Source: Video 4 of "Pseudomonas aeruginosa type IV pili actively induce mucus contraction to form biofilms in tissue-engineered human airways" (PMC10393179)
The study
The authors grow human airway epithelium from primary human bronchial epithelial (HBE) cells, with mucus and an air-liquid interface, infect it with the bacterium P. aeruginosa, and film how the bacteria and the mucus behave over hours of colonization.

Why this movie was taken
It follows individual bacteria on mucus that is still on the living culture. Here the HBE cells are a 4-month-old culture on a Transwell membrane insert, not the tubular gel used for most infections. P. aeruginosa (PAO1, apparently wild type; no mutant is named) makes the fluorescent protein mScarlet (orange). Mucus is labelled with fluorescent jacalin, a lectin that binds glycans (green). The epithelial cells are not shown in a separate colour. About 100,000 bacteria were loaded on the apical side 3.5 h before filming. Single panel, spinning disk confocal. There was no culture medium in the imaging setup, so samples could dry within minutes. Printed clock 0 to 30 min, 121 frames, so about 15 s apart if evenly spaced. Scale bar 25 µm.

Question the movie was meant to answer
What do individual bacteria do on the mucus over time, and do they change position, and if so how?

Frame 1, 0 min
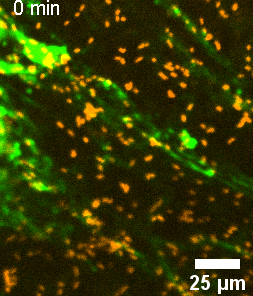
The airway epithelium normally protects itself with mucus, a hydrated gel of heavily glycosylated mucins that traps inhaled microbes so that beating cilia can carry them away. Here jacalin, by binding glycans, shows mucus on a living HBE culture as dense clumps joined to thin, roughly parallel strands; secretion and ciliary pulling probably drew them out, though neither cilia nor cells are visible. The jacalin-poor areas between them may hold thinner or less glycan-rich mucus rather than none.

After 3.5 h, PAO1 has colonized this surface but has not built a continuous biofilm. Most mScarlet-labelled bacteria are single rods or short chains and pairs, some perhaps recently divided, while a few have gathered into compact groups of several cells. Many line the strands or sit on the dense clumps, which suggests association with mucus, yet many others lie in the jacalin-poor areas. Bacteria are fainter in the lower part of the field, probably because the uneven surface leaves the focal plane.

P. aeruginosa can swim with its flagellum and, in other work, crawls over surfaces by extending and retracting type IV pili. One frame cannot show which happens here. Independent paths would indicate active motility; neighbours and strands shifting together would indicate mucus flow, contraction or drying.

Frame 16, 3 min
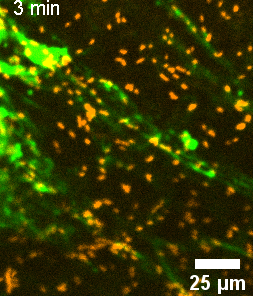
PAO1 is rearranging on mucus that mostly holds still, which favours active crawling over passive carriage. The dense jacalin-labelled clumps and main strands keep their layout apart from a common drift of about a micron, while neighbouring bacteria take different paths. Near the centre of the field, one rod crosses about 6 µm to join a neighbour within the first minute or two, and the pair stays together. Later, a bacterium on the edge of the largest central group separates and moves a few microns away, while most of the group stays put. Just above, rods spread out along a faint strand, so some motion may follow the mucus.

Micron-scale steps over tens of seconds to minutes fit twitching, in which type IV pili attach, retract and drag the cell. Flagellar swimming is typically tens of microns per second, so sustained swimming is unlikely for these cells. Pili are not visible, and some separations could be daughters parting after division. Mucus shows no obvious contraction from drying so far.

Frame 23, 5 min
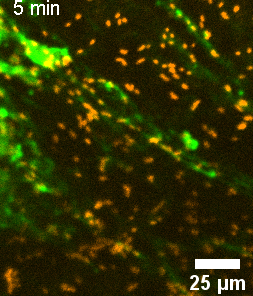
PAO1 keeps forming and loosening contacts, so the small groups are not yet fixed. In the upper middle, one rod in a loose row closes a few microns on its neighbours early in the interval, making a compact knot that persists while adjacent rods barely move. Meanwhile the largest central group opens from a dense patch into a slanted row, leaning the same way as the mucus strands. These opposite changes, while the jacalin-labelled strands keep their layout, support local motility, probably pilus pulling on mucus or other cells, over bulk transport. Aggregation in other work often starts with such encounters, but net growth is not evident here.

Contact is loose even within pairs. Below the upper-middle knot, two rods that met end to end in the first minute draw into one short, thick body at about 4-5 min, probably by sliding over each other, then lengthen out again by 5 min. A long body here can therefore be two cells rather than one growing cell. Several other pairs stay put, suggesting adhesion or pauses between pulls.

Below the central group, a row of rods breaks up and dims; the jacalin around it dims as well, so part of the apparent dispersal is a change of focus.

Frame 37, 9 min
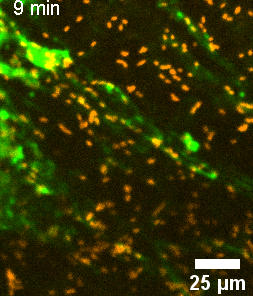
PAO1 continues to exchange neighbours, and some cells now gather along a mucus strand. On the upper strand, one rod turns and moves back a few microns while others approach from the opposite side; they meet by about 7 min and remain together at 9 min. Opposing motion on one strand argues against mucus flow carrying them and fits pilus pulling, with the strand perhaps acting as a track or a dense set of attachment sites. The jacalin-labelled mucus itself only drifts by about a micron, with no clear contraction.

Other groups break apart. The largest central group divides by about 7 min: several rods sit farther up along the strand direction, leaving a tight cluster behind. The upper-middle knot has also loosened into a short row, so contact there was reversible. At that row's lower edge, a rod that had been one body from the start opens into two cells by about 8-9 min, perhaps daughters separating after division.

Long bodies also form by joining. Toward the left mucus, two rods stay about 8 µm apart until about 6 min; then one crawls roughly 4-5 µm in about a minute to lie end to end with the other, and the pair now looks like one long rod. Aggregation so far looks like a balance of joining and leaving.

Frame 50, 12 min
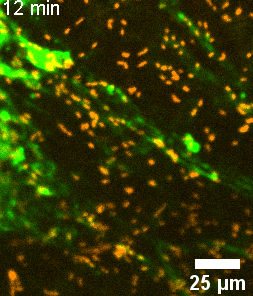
PAO1 is making longer, directed moves, and its gatherings remain reversible. One isolated rod crosses roughly 8-9 µm of jacalin-poor surface in about 2 min and joins bacteria at the edge of the dense mucus below the large clump. A second rod, apparently leaving a nearby small group, heads the same way and ends beside a small jacalin-labelled spot. Neighbouring rods, including the long end-to-end pair between these paths and the central group, barely move, so flow is unlikely. The speed, near 0.07 µm/s, fits twitching by repeated pilus pulls; PAO1 twitching inside corneal cells has a median of 0.074 µm/s (PMC6703432). Two cells cannot establish attraction to mucus; chance encounters followed by sticking would look the same.

The meeting on the upper strand has dispersed, so that contact was temporary. Meanwhile rods in the upper-middle row pack together again, and cells along the lower central strand tighten into a denser patch. Right of that row, the two rods that met in the first minute, and have stayed in close contact or just apart since, separate clearly at about 12 min. This split is two old neighbours letting go, so it needs no division. The strands still only drift slightly.

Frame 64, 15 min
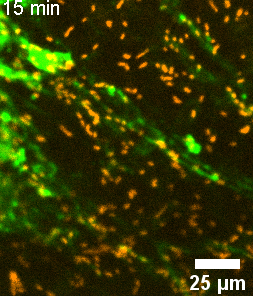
PAO1 is lining up into chains, most clearly in the largest central group. By about 14 min its irregular clumps have drawn into two neighbouring slanted rows, which lean the same way as the mucus strands but somewhat more steeply. Polar type IV pili pulling rods lengthwise could do this, perhaps along fibres too jacalin-poor to see; side-by-side contact between rods, or daughters staying end to end, could too. A row near the right edge, beside a faint strand, also fills in.

Along the main lower strand, a few rods travel about 10 µm back toward the bacterial patch farther up it and stop just beside it by 15 min. They move at about 0.05-0.06 µm/s, opposite to the mucus's slight drift, so carriage by mucus is unlikely and twitching fits well.

Partners also change. Above the large clump, a rod leaves an end-to-end neighbour and meets a different rod at about 15.5 min, and the new pair at once looks like one long rod. The denser patch on the lower central strand has meanwhile loosened into spaced cells. Gathering therefore remains reversible, and mucus still shows no clear contraction.

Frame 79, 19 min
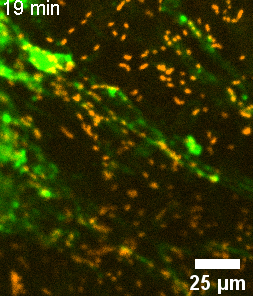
PAO1 keeps remodelling its chains rather than growing them into one aggregate. The upper of the two central rows loosens: from about 17 min, rods occupy the gap between it and the patch beneath the large mucus clump, then several close into a tight knot by 19 min. The row's lower end forms a small branched junction. The right-edge row that had filled in also opens a gap, while cells on the main lower strand join into a more continuous line. With jacalin-labelled mucus almost fixed, these changes fit local twitching, with contacts made and broken by pili.

In the sparser area above, two long bodies come apart, and both had already been seen as more than one cell. Above the large clump, the two rods that joined at about 15.5 min part again at about 18.5 min, still lying in line. In the upper middle, two cells that lay apart at about 4 min, then touched and overlapped, spread out again into a short row with a neighbour. Splitting of a long body is therefore often contact ending, and growth need not be invoked here. A rod near the left mucus turns in place, while the long pair nearby hardly moves.

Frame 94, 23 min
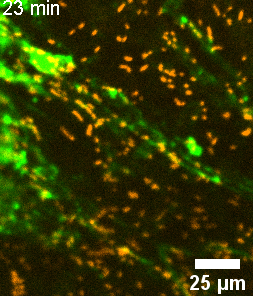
PAO1 both gathers on mucus and moves apart within this interval. One isolated rod above the large clump travels about 9 µm toward it, slowly at first (near 0.04 µm/s overall), and by 23 min can no longer be told apart from bacteria on the clump's edge. A nearby rod scarcely shifts and the clump stays fixed, so this looks like twitching rather than flow; whether mucus attracts the cell or simply catches it remains open.

In the central group, the branched junction comes apart into several long, roughly parallel rods or end-to-end pairs, separated by gaps, while the knot above it also opens. Side-by-side packing or pulling along shared fibres could align them. One rod leaves the chain on the strand just above at about 21 min and crosses several microns to a small jacalin-labelled spot, where other rods gather.

Elsewhere, two rods in the sparser upper area meet, while the arc near the top right scatters. Contacts still turn over within minutes, and mucus shows no clear contraction.

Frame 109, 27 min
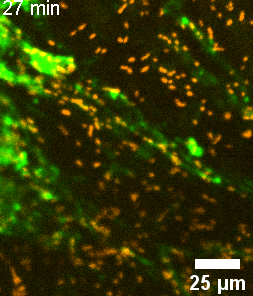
PAO1's long bodies are resolving into separate cells that then crawl apart, so the parallel long rods noted earlier were at least partly end-to-end pairs. The long body beside the left mucus, almost still until now, loses its lower end by about 24-25 min; that cell moves roughly 4 µm away while its partner stays and dims. These two rods had crawled together at about 7 min, so this is a contact ending after some 17 min rather than daughters parting. The neighbouring long rod also splits, but its parts shift about 6 µm along the strand direction and pack into a compact pair.

Right of the large clump, a rod that had been one body since filming began resolves into two at about 24 min. It is a better candidate for division, although it did not visibly lengthen first. One of the cells moves off, pauses for about a minute, then crosses about 8 µm in 45 s to settle against another rod. That burst, near 0.17 µm/s, is faster than the earlier moves; burst and pause fit pili that pull, release and attach again.

The top-right arc stretches into a row beside a faint strand, and the central chains remain loose. Jacalin-labelled mucus barely drifts, which argues against drying or flow as the driver.

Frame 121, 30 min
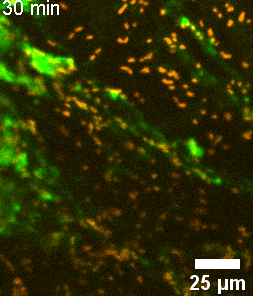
PAO1 gathers again as filming ends, still without building a lasting aggregate. The row beside the faint upper-right strand stays open until about 29 min, then folds into a compact knot, while jacalin-labelled mucus nearby holds its layout. Cells on the left mucus also draw together after briefly trailing a faint tail. Conversely, a rod on the upper-right strand ends about 6 µm from its neighbours. These opposing local moves fit twitching, probably through pili pulling on mucus or other cells, better than mucus contraction.

The two rods right of the large clump nearly overlap at 29 min, then lie end to end along a new diagonal. Bacteria can therefore reorient and stay close as well as separate.

Bacteria below the central patch dim or disappear, probably partly through focal loss, so this is not clear evidence of dispersal. Over 30 min, individual motility visibly reshapes groups, but net aggregate growth remains unproven.

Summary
Mucus normally traps inhaled bacteria on the airway surface. Here PAO1 starts as scattered single rods, pairs and small groups, both on jacalin-labelled strands and in the jacalin-poor areas between them (0 min). The bacteria then crawl micron-scale distances while the mucus keeps its layout: it drifts about 6 µm as a whole over 30 min, and its parts shift against each other by only about 1 µm. The largest central group loosens into a slanted row by 5 min, becomes two chains by 14-15 min, and separates into long rods or end-to-end pairs by 23 min. Single rods travel about 8-11 µm around 9-15 min, some to mucus or other cells. Rods repeatedly meet end to end, look like one long rod, and part again: right of the upper-middle group (joined at 1 min, parted at 12 min), beside the left mucus (7 and 24-25 min) and above the large clump (15.5 and 18.5 min). An upper-right row folds into a knot after 29 min. Type IV pili probably drive this remodelling by attaching and retracting. Bacteria join and leave groups, with no clear net aggregation; in the upper right, which stays best focused, the share of bacterial area in larger clusters shows no lasting rise. Outside it, both labels dim together at about 5-8, 17-19 and 27-30 min and recover after the first two, so this is mainly focus shift rather than dispersal or progressive drying.

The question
Individual PAO1 cells do change position. They move in separate, intermittent steps, typically 0.05-0.1 µm/s while travelling and near 0.17 µm/s in the fastest clear burst (about 26 min); they turn, join neighbours and leave them. Many stay nearly still: in the upper right, just over half of tracked 4-min intervals show less than 1 µm of movement. The movie answers this part clearly: compare the central group at 0, 5, 15 and 23 min with the stable mucus strands, and the opposing moves on the upper strand at 5-9 min. It answers "how" only partly. Speed and independent paths fit twitching (median 0.074 µm/s for PAO1 inside corneal cells, PMC6703432) better than sustained swimming or mucus flow, but pili are not visible. The study's S7 movie gives a useful contrast: a ΔpilA mutant, which lacks these pili, is carried along with flowing mucus and its groups largely keep their arrangement. That mucus flows and the infection is older, so it is not a matched control. Attraction to mucus, lasting aggregation and mucus contraction by bacteria are not demonstrated here.

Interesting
1. Bacteria form chains that lean the same way as the mucus strands, somewhat more steeply at 15 min and closer to them by 23 min (central group). Mucin fibres too jacalin-poor to see might guide them, or the rods might align by contact or division. Confidence in the chains is high, in guidance low. Compare cell and fibre orientation using a second mucin label, and film ΔpilA on still mucus.

2. Long rods are often two cells in temporary contact. At least three pairs are seen both to join and to part, with contacts lasting from 3 to about 17 min, so splitting alone is poor evidence of division. Two rods that were one body from the start and then opened (8-9 and 24 min) are better candidates. Confidence is high for the contacts, low for division. Track lineages with a membrane or septum marker and faster z-stacks.

3. Mobile and nearly stationary rods lie side by side (9-15 min). Cells may differ in pilus activity or adhesion, or simply pause. Confidence is high for uneven movement, low for cause. Track cells for longer under humid conditions with labelled pili and a cyclic-di-GMP or cAMP reporter.

